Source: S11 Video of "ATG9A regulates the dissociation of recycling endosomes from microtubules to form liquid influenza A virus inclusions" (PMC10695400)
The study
The authors investigate how influenza A virus uses Rab11a recycling endosomes, which bind the viral ribonucleoproteins (genome segments), to build membrane-less viral inclusions in human lung epithelial A549 cells. They deplete host factors, including ATG9A, with siRNA and examine the inclusions and their relation to the endoplasmic reticulum and microtubules.

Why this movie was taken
It is the infected control of a live-imaging set comparing non-targeting siRNA with ATG9A siRNA, each with and without infection. A549 cells stably expressing low levels of wild-type GFP-Rab11a (shown in magenta; marks Rab11a endosomes and serves as a proxy for viral inclusions) were given non-targeting siRNA for 48 h, then infected with PR8 virus at MOI 3. SiR-Tubulin dye labels microtubules (green). Single merged panel, spinning disk confocal, filmed from 8 h after infection, 2 s per frame for 10 min; the printed clock runs 00:00 to 10:00 (min:s). Scale bar 10 µm.

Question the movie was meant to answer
In infected control cells, what shapes do the Rab11a structures have, how do they move, and how are they placed relative to microtubules over time?

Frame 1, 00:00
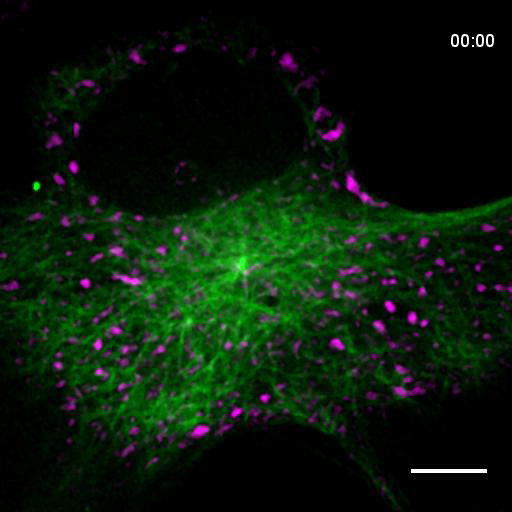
At 8 h of infection, this A549 cell has its Rab11a gathered in many separate bodies across the cytoplasm, consistent with viral inclusions. Rab11a normally marks recycling endosomes, which motors carry along microtubules between the perinuclear region and the plasma membrane. Influenza co-opts them: genome segments copied in the nucleus leave as vRNPs, whose polymerase binds active Rab11a. Other work shows that vRNP-laden Rab11a membranes then collect near the ER as liquid-like inclusions, thought to concentrate the eight segments for assembly. GFP-Rab11a is only a proxy here, since vRNPs are unlabelled.

Microtubules radiate from a bright focus beside the dark nucleus, probably the centrosome, so the tracks are intact. Rab11a is not massed at that focus, as a pericentriolar recycling compartment would be. It forms small puncta, rounded bodies around 1 µm and some elongated or curved ones up to several micrometres, with large examples near the cell edges and around the nucleus. Many lie within the microtubule mesh, but in so dense a network overlap does not prove attachment.

With ATG9A intact, this cell sets the infected baseline. Motion must show whether the bodies are transported, tethered or drifting, and whether they fuse or divide.

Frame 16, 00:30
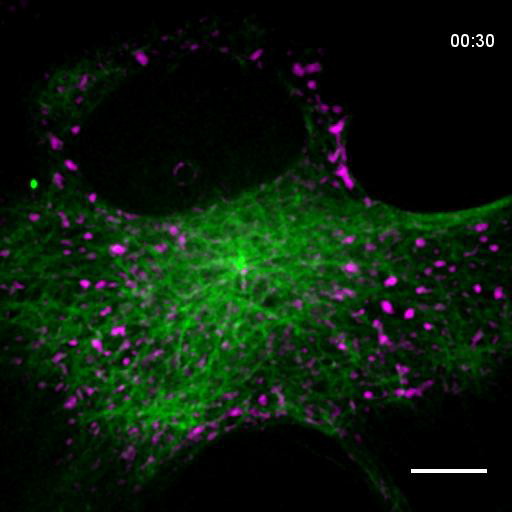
The larger Rab11a bodies mostly jiggle in place while changing shape and exchanging material with neighbours, as expected of loosely held, deformable membrane clusters rather than cargo on continuous motor runs. In the cytoplasm to one side of the centrosome, two prominent rounded bodies shift by less than about 1 µm in 30 s. Near them, two adjacent puncta become one brighter body by about 10 s and stay together, probably by coalescence, although a single optical plane cannot exclude overlap. On the opposite side, a bent body about 4 µm long breaks up from 00:08 and is scattered puncta by about 00:26.

At the cell edge beside the nucleus, an elongated body draws in and its thin tail separates, leaving a small remnant, while strands come to link it with the body further along the edge. Such stretching and splitting suggests pulling on pliable membrane, perhaps by motors or attached ER, neither of which is labelled.

The microtubule array stays radial, and Rab11a does not build up at its focus. From 00:02 to about 00:24, a thin, straight Rab11a thread of roughly 4 µm lies along the local microtubules without clear travel, probably a tubular carrier. Small puncta rearrange too much to be followed confidently.

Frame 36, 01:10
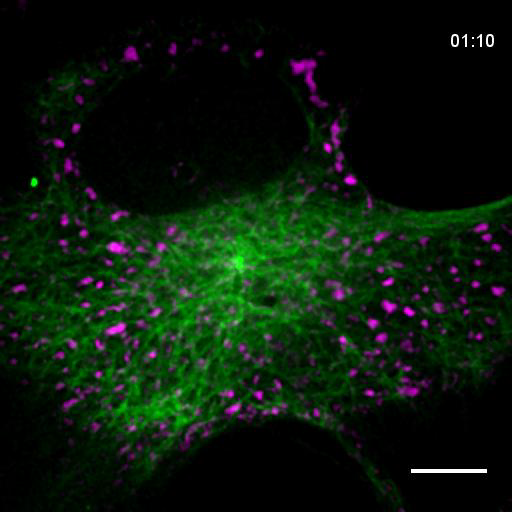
Rab11a membrane keeps redistributing among neighbouring bodies, joining in one place while breaking apart in another, with little net transport. Along the narrow strip of cytoplasm beside the nucleus, the elongated body and its linking strands come apart from about 00:44, and the lower piece rounds up by 01:10. Just further along the strip, separate bodies become connected by a strand at about 00:50 and then form one branched structure. Rounding after separation suggests that tension was released, though the puller is still unidentified: motors or attached ER are both possible.

The two prominent bodies beside the centrosome stay within about 1 µm of their starting positions. A third reaches toward one of them near 00:50, appearing to bridge briefly, then separates again, so contact need not end in fusion. Another bright body nearby fades; it may have dispersed or left the focal plane.

The microtubule array remains radial throughout, so this confinement and remodelling occur with tracks present, and array collapse cannot explain them.

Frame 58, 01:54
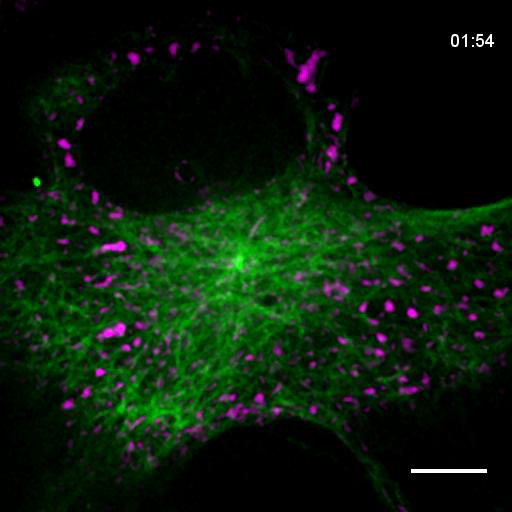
The larger Rab11a bodies go on changing shape without moving far, which fits pliable clusters pulled locally while something holds them in place, but a thin tubule now makes a directed run. Across the centrosome from the pair followed so far, two other prominent bodies also keep their sites. The lower becomes notched and two-lobed by about 01:40, then lengthens into a lobed chain; the upper stays compact until about 01:40, then stretches a tail away from the centrosome. Neither visibly divides.

In the strip beside the nucleus, the branched body loses its trailing tail by about 01:32 and becomes compact, then extends new arms by 01:54. Further along, the linked chain stretches, then breaks into separate, shorter bodies. Compaction is therefore reversible, suggesting intermittent pulling.

Between that strip and the centrosome, a thin Rab11a tubule appears at about 01:24. Its leading end advances about 5 µm toward the centrosome within about 4 s and then stops, while its trailing end slowly draws in, shortening it from about 5 µm to about 3 µm by 01:54. A run of just over 1 µm/s along radial microtubules, toward their focus, fits a dynein-driven carrier, though motors are unlabelled and faint Rab11a already lay ahead of it. Thin tubules may thus ride tracks while the larger bodies stay put.

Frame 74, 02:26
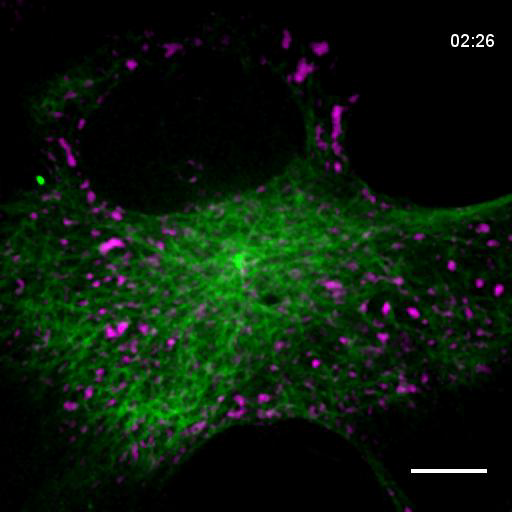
Rab11a bodies keep trading membrane with their neighbours, and fission and joining now run side by side in the same strip beside the nucleus. The branched body stretches its arm until, by about 02:10, a separate piece lies beyond it. Just along the strip, two bodies line up over the same seconds and become one rod more than 4 µm long by 02:16. On the opposite side of the nucleus, another stacked pair also merges into a rod. These rods do not round up by 02:26, so either tension or a scaffold probably holds them extended; a simple liquid drop would relax. Close packing below the resolution limit could also look like joining.

The two prominent bodies beside the centrosome still hold their sites: the upper bends into an arc, while the lower deepens its notch without clearly dividing.

The tubule that ran toward the centrosome goes on drawing in its trailing end, is under 2 µm by 01:58 and is gone by about 02:04, probably merging with faint Rab11a there or leaving the focal plane. Near the same place, another thin thread of about 3 µm forms by 02:06 and separates into two puncta by 02:16. Thin carriers are thus brief here, while the larger bodies persist. Microtubules stay radial, again arguing against array loss as the cause of their confinement.

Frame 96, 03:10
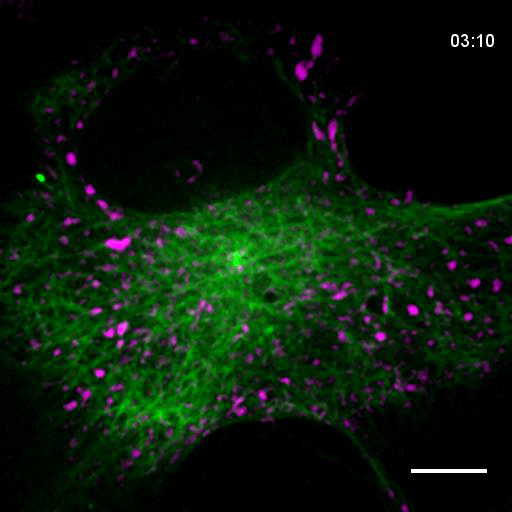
Some Rab11a bodies now relax or break, showing that their stretched shapes are temporary. The rod on the far side of the nucleus, nearly 4 µm long at 02:26, shortens into one rounded body of about 2 µm by about 02:56. The longer rod in the strip beside the nucleus holds more than 4 µm until about 02:54, then loses its lower end by 02:58: the main part thickens into a spindle, with a beaded tail below it. Beside it, weak puncta gather into a compact body by about 02:54. Stretched bodies can therefore end by slow rounding or by fission, as viscous, deformable clusters would when local pulling eases or membrane pinches, though tilting out of the focal plane could also shorten them.

Fission proceeds elsewhere too. The lower prominent body's notch deepens until its two lobes separate by about 03:02, and they remain beside each other. The upper body straightens from an arc into a short rod without leaving its site. Further along the strip, two large bodies draw into line and touch around 02:56 but remain distinct, so contact again does not ensure merging.

The microtubule array stays radial; a few faint Rab11a puncta lie near its focus without building up there.

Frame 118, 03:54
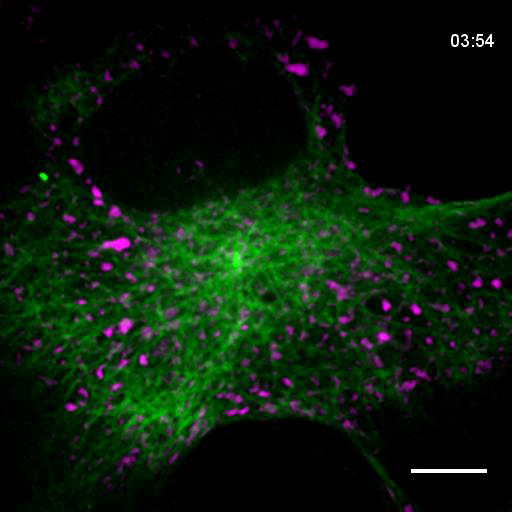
Rab11a membrane is passing through joined and separated states within seconds, so contact here is not a one-way step toward larger inclusions. In the strip beside the nucleus, two side-by-side bodies become bridged by about 03:24, form a continuous hook near 03:46, and lie apart in several pieces by 03:54. Further along, the two large bodies that were touching part by about 03:16, and one then swings crosswise and bends while staying separate. Changing pulls on pliable membrane could explain this, though the force is still unidentified.

In the cytoplasm away from the nucleus, several compact rounded bodies move only about 0.5 µm or less over 44 s, even among visible microtubules. Local conditions thus probably set how strongly a body is deformed, while tethering or crowding limits its travel. One body near the centrosome extends a thin arm around 03:40 and largely loses it by 03:54, so stretching is again brief.

Of the prominent bodies, the upper draws out a tail in place, and the lower's two lobes remain neighbours. The microtubule array stays radial.

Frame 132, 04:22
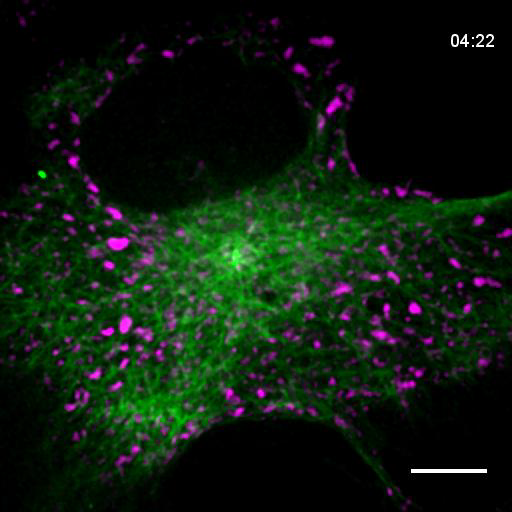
Rab11a membrane again goes from gathered to stretched, and here the stretching follows the local microtubules. In the narrow strip beside the nucleus, the pieces left at 03:54 collect into a compact body by about 04:04. It then elongates along the strip into a rod of 2-3 µm that lasts to 04:22. Just below, where microtubules hug the curved cell edge, a thin, beaded strand several micrometres long forms from about 04:12 and persists. Its alignment suggests that motors draw the membrane out along the bundle, but a narrow space or attached ER could also impose that direction.

The upper prominent body withdraws its tail by about 04:12 and becomes compact in place, so relaxation accompanies stretching elsewhere. The lower pair remains two neighbours about 2 µm apart without rejoining. Some rounded bodies farther out barely move.

Faint Rab11a puncta around the microtubule focus look stronger at 04:22, but Rab11a brightens across that whole frame by about a fifth, so this is not evidence of gathering at the centrosome.

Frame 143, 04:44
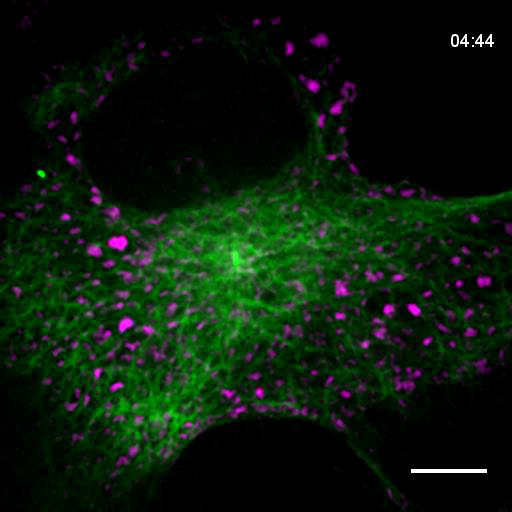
Stretched Rab11a membrane mostly draws back into compact shapes over these 22 s, so the bodies again recoil without being carried away. At the cell periphery, an elongated body shortens into a rounded one about 2 µm across, and a tailed body across the cytoplasm loses its tail while staying in place. In the strip beside the nucleus, the beaded strand along the microtubule bundle breaks into separate puncta, so that alignment was temporary. Just above it, membrane bends into a hook by about 04:30 and is a small ring by 04:44, beside a compact body. The ring may be membrane curled around unlabelled material, or a loop of linked puncta.

The upper prominent body holds its site, whereas one partner of the lower pair shrinks from about 04:34 and is gone by 04:40, leaving only weak fragments; it probably dispersed or left the focal plane. Faint Rab11a persists around the microtubule focus without forming a bright cluster, which argues against a rebuilt pericentriolar compartment. The microtubule array stays radial.

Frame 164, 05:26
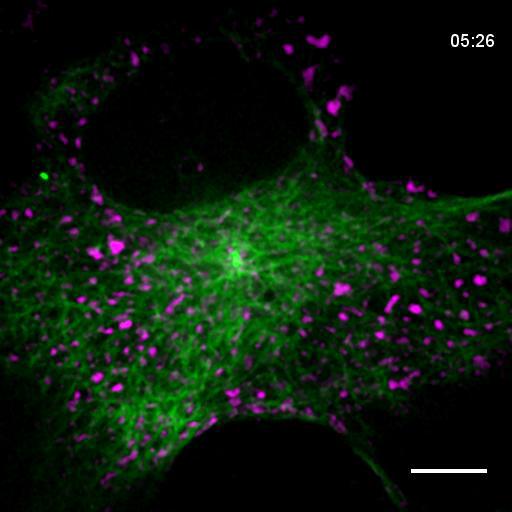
Rab11a membrane is again drawn out and gathered up in place, and the new stretches do not share one direction. Between the centrosome and the lower prominent body, Rab11a signal lines up by about 05:20 and is a rod of roughly 3 µm at 05:26, pointing along the radial microtubules. On the other side of the centrosome, a rounded body thins into scraps by about 05:08, then its membrane regathers by 05:20 as a rod nearly 3 µm long, lying across the radial direction, while its compact neighbour barely changes. Microtubule motors could therefore account for some stretching; unlabelled ER or crossing tracks may contribute elsewhere.

In the strip beside the nucleus, the ring opens into an elongated form by 04:52 and is gathered with its neighbour into a compact body by 05:04, ending as a lobed body beside a smaller one. A transient loop of pliable membrane now seems likelier than a stable shell.

The upper prominent body becomes angular and the lower one shrinks, perhaps losing membrane or leaving focus, but both keep their sites. Rab11a still does not mass at the centrosome.

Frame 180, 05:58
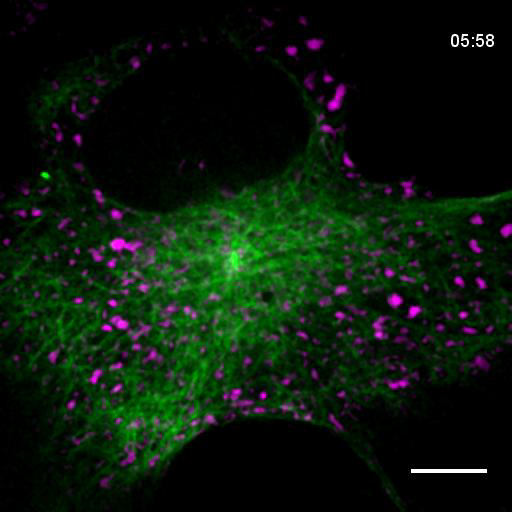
Rab11a membrane gathers and relaxes in some bodies while others send out arms, still without long-range transport. In the strip beside the nucleus, the lobed body and its smaller neighbour join by about 05:42 into a rod of roughly 3.5 µm that persists to 05:58, probably by coalescence, though close contact could look the same. Across the centrosome, the rod seen at 05:26 rounds up by about 05:48 into a body of about 2 µm beside its compact neighbour, again fitting slow recoil once pulling eases.

The upper prominent body holds its site, but from about 05:52 extends an arm of about 2 µm toward the centrosome, roughly along the radial microtubules. Dynein could draw membrane that way, but so could attached ER or a neighbouring punctum making contact.

The aligned rod near the lower prominent body is gone by 05:32; it may have been a chance line of puncta, so it is weak evidence for motor pulling. Microtubules remain radial, without Rab11a massing at their focus.

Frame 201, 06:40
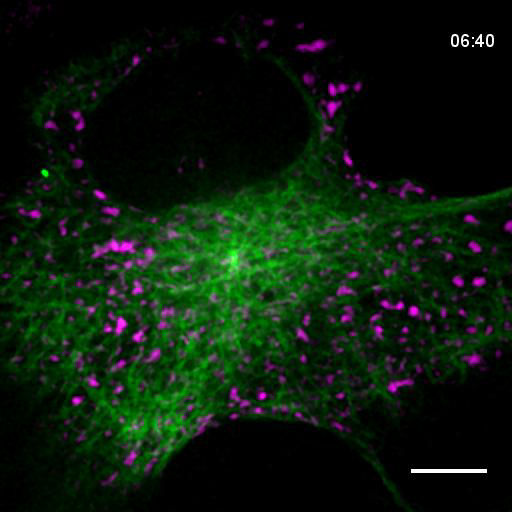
Rab11a bodies that had rounded up are being drawn out again, so rounding is not an end state and the pulling on them comes and goes. Across the centrosome, the body that had recoiled to about 2 µm by 05:48 thins from about 06:26 into a dumbbell, two lobes joined by a narrow neck. Its partner, 2-3 µm away, stays compact and in place, so the force probably acts very locally, as a motor or an ER contact on one body would, rather than as flow through the cytoplasm, unless the two bodies differ in stiffness.

In the strip beside the nucleus, the rod that seemed to form by coalescence comes apart and leaves several pieces by 06:40; the joining was reversible, or was only close contact. Nearby, two bodies line up into one elongated form of about 4 µm.

The upper prominent body's arm detaches as a faint patch by about 06:08 and touches it again from 06:12 to 06:24, while the body itself stays compact. From about 06:36 it becomes a lobed chain of about 5 µm at its site, possibly including neighbouring puncta. The lower body changes shape in place. Microtubules remain radial, without Rab11a gathering at their focus.

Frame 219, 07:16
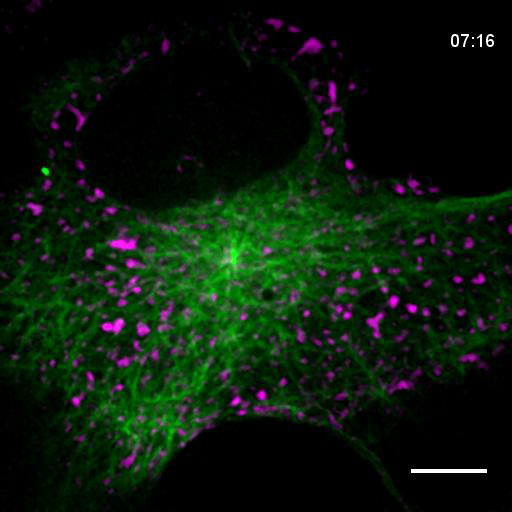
Rab11a membrane is gathering again at its existing sites, so the stretched forms of the last interval were passing states. The upper prominent body, a lobed chain of about 5 µm at 06:40, sheds its outer end by about 06:48 and remains a thick body of just under 4 µm. The lower one takes up the small body beside it by about 07:04, giving a two-lobed form of about 3 µm; this is probably coalescence, though close contact could look the same. Across the centrosome, the dumbbell comes apart, leaving a compact body beside its steady partner. A branched body appears next to them, perhaps partly built from the lost lobe.

Below the lower prominent body, a thin Rab11a rod lies along the radial microtubules from about 06:42 to 06:54, then shortens and breaks up by about 07:04. It lasts only seconds and makes no clear run, so motor pulling is possible but unproven. Beside the nucleus, one elongated body recoils into a tailed, triangular form while another curls into an arc. The radial array persists without Rab11a massing at its focus.

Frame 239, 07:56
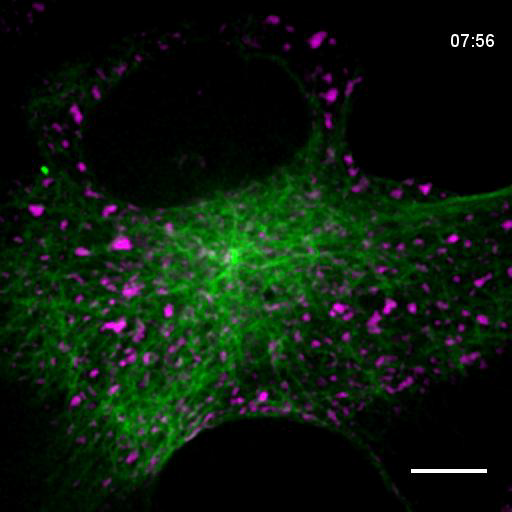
Over these 40 s, gathering predominates: several Rab11a bodies pull stretched membrane back in without leaving their sites. The upper prominent body shortens from just under 4 µm to a thicker body of about 3 µm by 07:36 and stays compact. Beside the nucleus, the arc draws into a short rod, and the tailed triangular body loses its tail and becomes ovoid. Such recoil fits pliable clusters relaxing when pulling eases.

Between the two prominent bodies, separate puncta line up as an irregular chain near 07:42 and form one body about 2 µm across by 07:56. This probably reflects local coalescence of vesicles, although tight packing would look the same.

Relaxation is not cell-wide. The lower body keeps its notch, while its neighbour stretches into a rod of nearly 3 µm by 07:42, then curves and fades, dispersing or leaving focus. Across the centrosome, one compact partner flares from about 07:36 and reaches the branched body beside it by 07:48, without fully merging by 07:56. The other partner stays round and in place, again pointing to very local forces. Microtubules remain radial, with only faint Rab11a near their focus.

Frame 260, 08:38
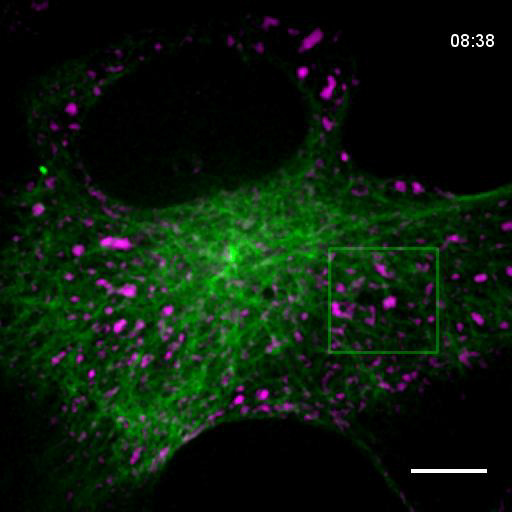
Stretching returns to bodies that had just gathered, which again fits intermittent pulling on pliable Rab11a membrane rather than steady growth into larger inclusions. The upper prominent body stays compact until about 08:16, then lengthens away from the centrosome into a rod of about 4 µm by 08:38, still at its site. Beside the nucleus, an ovoid body likewise draws out to about 3 µm.

The lower prominent body does the opposite: it throws out short arms and briefly curves toward its neighbour near 08:24, then ends as an ovoid under 2 µm, having probably shed or lost contact with membrane. Between them, the body formed at 07:56 bends and reshapes, ending compact with a tail linking it to nearby puncta.

In the region the authors now box, across the centrosome, the steady compact partner, which had held its place while its neighbours remodelled, dims from about 08:04 and is nearly gone by 08:24. It dispersed or left the focal plane, so even compact bodies may not be permanent. Its partner compacts, while the elongated body beside them thins to faint fragments. Along the cell edge, two bodies close to about 2 µm apart without joining. Microtubules remain radial, and Rab11a does not mass at their focus.

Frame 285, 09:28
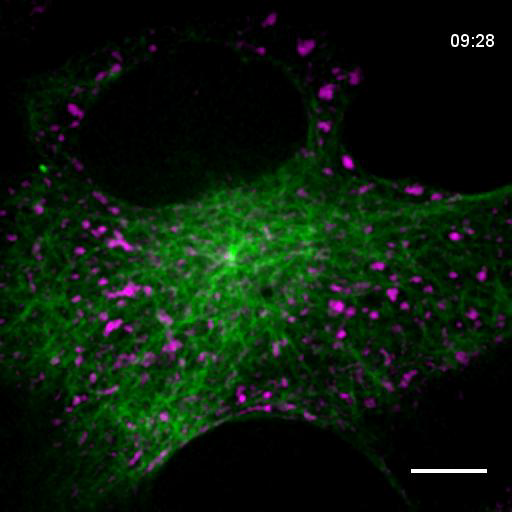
Rab11a membrane gathers again in several places while thinning out in others, so the inclusion-like bodies keep exchanging shape and partners without net transport. A clear joining occurs at the lower prominent body: a smaller body brightens beside it from about 08:42, the two lie side by side until 08:54, touch by 08:56 and form one rod of about 3 µm by 09:06, probably by coalescence. Along the cell edge, the two bodies about 2 µm apart at 08:38 break into a linked chain by about 09:04, which shortens into a rod of just over 2 µm with a separate piece alongside. They probably partly coalesced. The chain ran parallel to the edge microtubules, but the narrow space could also align it.

Across the centrosome, scattered, looped membrane condenses by 09:12 into a bright body of about 2 µm that stays within 1 µm of its site; its neighbour thins into a short rod by 08:54, then regathers. Beside the nucleus, two elongated bodies also recoil.

The upper prominent body goes the other way, becoming thin-armed and branched, which suggests pulls in more than one direction. Microtubules remain radial, without lasting Rab11a build-up at their focus.

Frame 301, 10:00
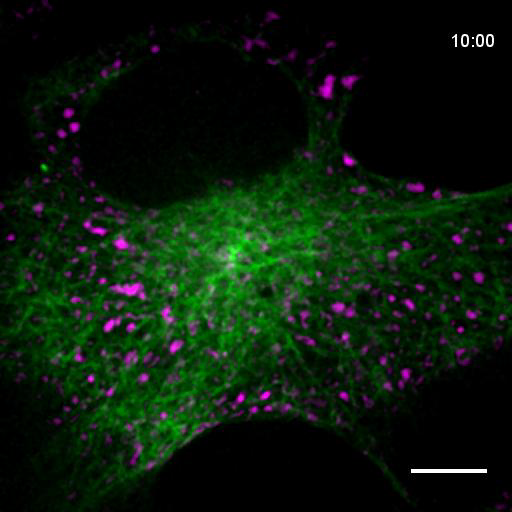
Rab11a bodies end the movie as they began, remodelling locally instead of travelling. The branched body beside the centrosome draws in its arms by about 09:44, dims briefly, then ends as a compact form of about 2 µm at its site. Below it, the next body thickens into a bar of about 4 µm, while a third becomes two-lobed. Beside the nucleus, an elongated body splits into two rounded ones by about 09:54, as expected if stretched membrane pinches and relaxes. At the periphery past the nucleus, one bright body fades to fragments, dispersing or leaving focus.

Strands lying along microtubules at the curved cell edge shorten or break into puncta, so alignment with that bundle was again temporary.

Over 10 minutes, these bodies mostly stay near their sites within a persistent radial microtubule array, without lasting gathering at its focus. Intermittent pulling plus tethering probably explains this, with motors and ER both candidates. Whether ATG9A sets that balance requires the depleted cells.

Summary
Influenza vRNPs bind active Rab11a on recycling endosomes, and other work shows that these membranes then cluster near ER exit sites as liquid-like inclusions (PMC6456594). In this infected control cell, Rab11a, the inclusion proxy, forms many separate bodies from 00:00, without lasting build-up at the microtubule focus, probably the centrosome.

Over ten minutes the larger bodies stretch, bend, round up, split and join, mostly near their sites. Rods form beside the nucleus by 02:26; one rounds up by 02:56, another sheds its end by 02:58. A notched body divides by about 03:02. Membrane at the cell edge strings out along microtubules from 04:12 and breaks into puncta by 04:44. Gathering predominates at 07:56, stretching returns by 08:38, and two bodies join by 09:06. The exception is a thin tubule that runs about 5 µm toward the centrosome near 01:24-01:28, at just over 1 µm/s.

No followed body grows steadily; the largest roughly doubles in area by 02:00, then fluctuates. Intermittent local pulling on pliable, tethered or crowded clusters probably explains this; motors and attached ER are both unlabelled. Other work supports a part for microtubules: nocodazole strongly reduces inclusion fusion and fission without preventing inclusions (PMC6456594), and infection lowers dynein on Rab11a and increases its arrest (PMC6946661). Focus changes may account for some apparent joining or disappearance.

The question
Shapes are clear: puncta, rounded bodies of about 1-2 µm, and rods, arcs, branched forms and occasional rings up to about 5 µm. Only about 6% of bodies are more than three times longer than wide.

Movement of the larger bodies is also clear: they jiggle and remodel with little net transport. Two prominent bodies on one side of the centrosome stay within about 2 µm of their starting sites throughout; a compact one on the other side does so until it fades at about 08:24, and signal returns within 1 µm of there by about 09:20. The Rab11a pattern keeps a correlation of about 0.5 over 30 s. In the mock-infected and the ATG9A-depleted infected companion cells it is about 0.14. Those movies are noisier, but the faster loss remains after allowing for that; with one cell each, it is only a comparison.

Placement is partly answered. Bodies lie throughout the radial array, and average Rab11a 1.5-5 µm from the focus is about equal to that farther out, whereas in the mock companion it is two to three times higher near the focus. In the ATG9A-depleted companion, about 20% of Rab11a structures are that elongated, and many lie along microtubules and near the nucleus. Here alignment is brief (01:24-02:02, 04:12-04:44). In this dense mesh, attachment cannot be separated from overlap, and fast puncta cannot be followed at 2 s per frame.

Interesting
1. Bodies in the strip beside the nucleus, where tubulin signal is sparse, remodel fastest: their pattern correlation over 30 s is about 0.36, against 0.55-0.58 in the cytoplasm on either side of the centrosome. Local ER contact, confinement or movement of the thin cell edge might explain it. Confidence is moderate for the pattern and low for the cause. Test: label the ER, correct for edge movement, and repeat after nocodazole.

2. A small, faint Rab11a ring lies within the nuclear outline at 00:00 and remains, fragmented, until 07:16, but is not evident from about 08:18. It may mark cytoplasm in a nuclear groove or invagination, or above or below the nucleus. Confidence is moderate that it is real and low on its identity. Test: z-stacks with a nuclear envelope marker.

3. At 04:44 a ring of Rab11a surrounds an unlabelled centre, then opens by 04:52. It could be membrane curling around ER or another organelle, or a chance loop of puncta. Confidence is low. Test: correlative electron microscopy, and super-resolution imaging with ER and vRNP labels.

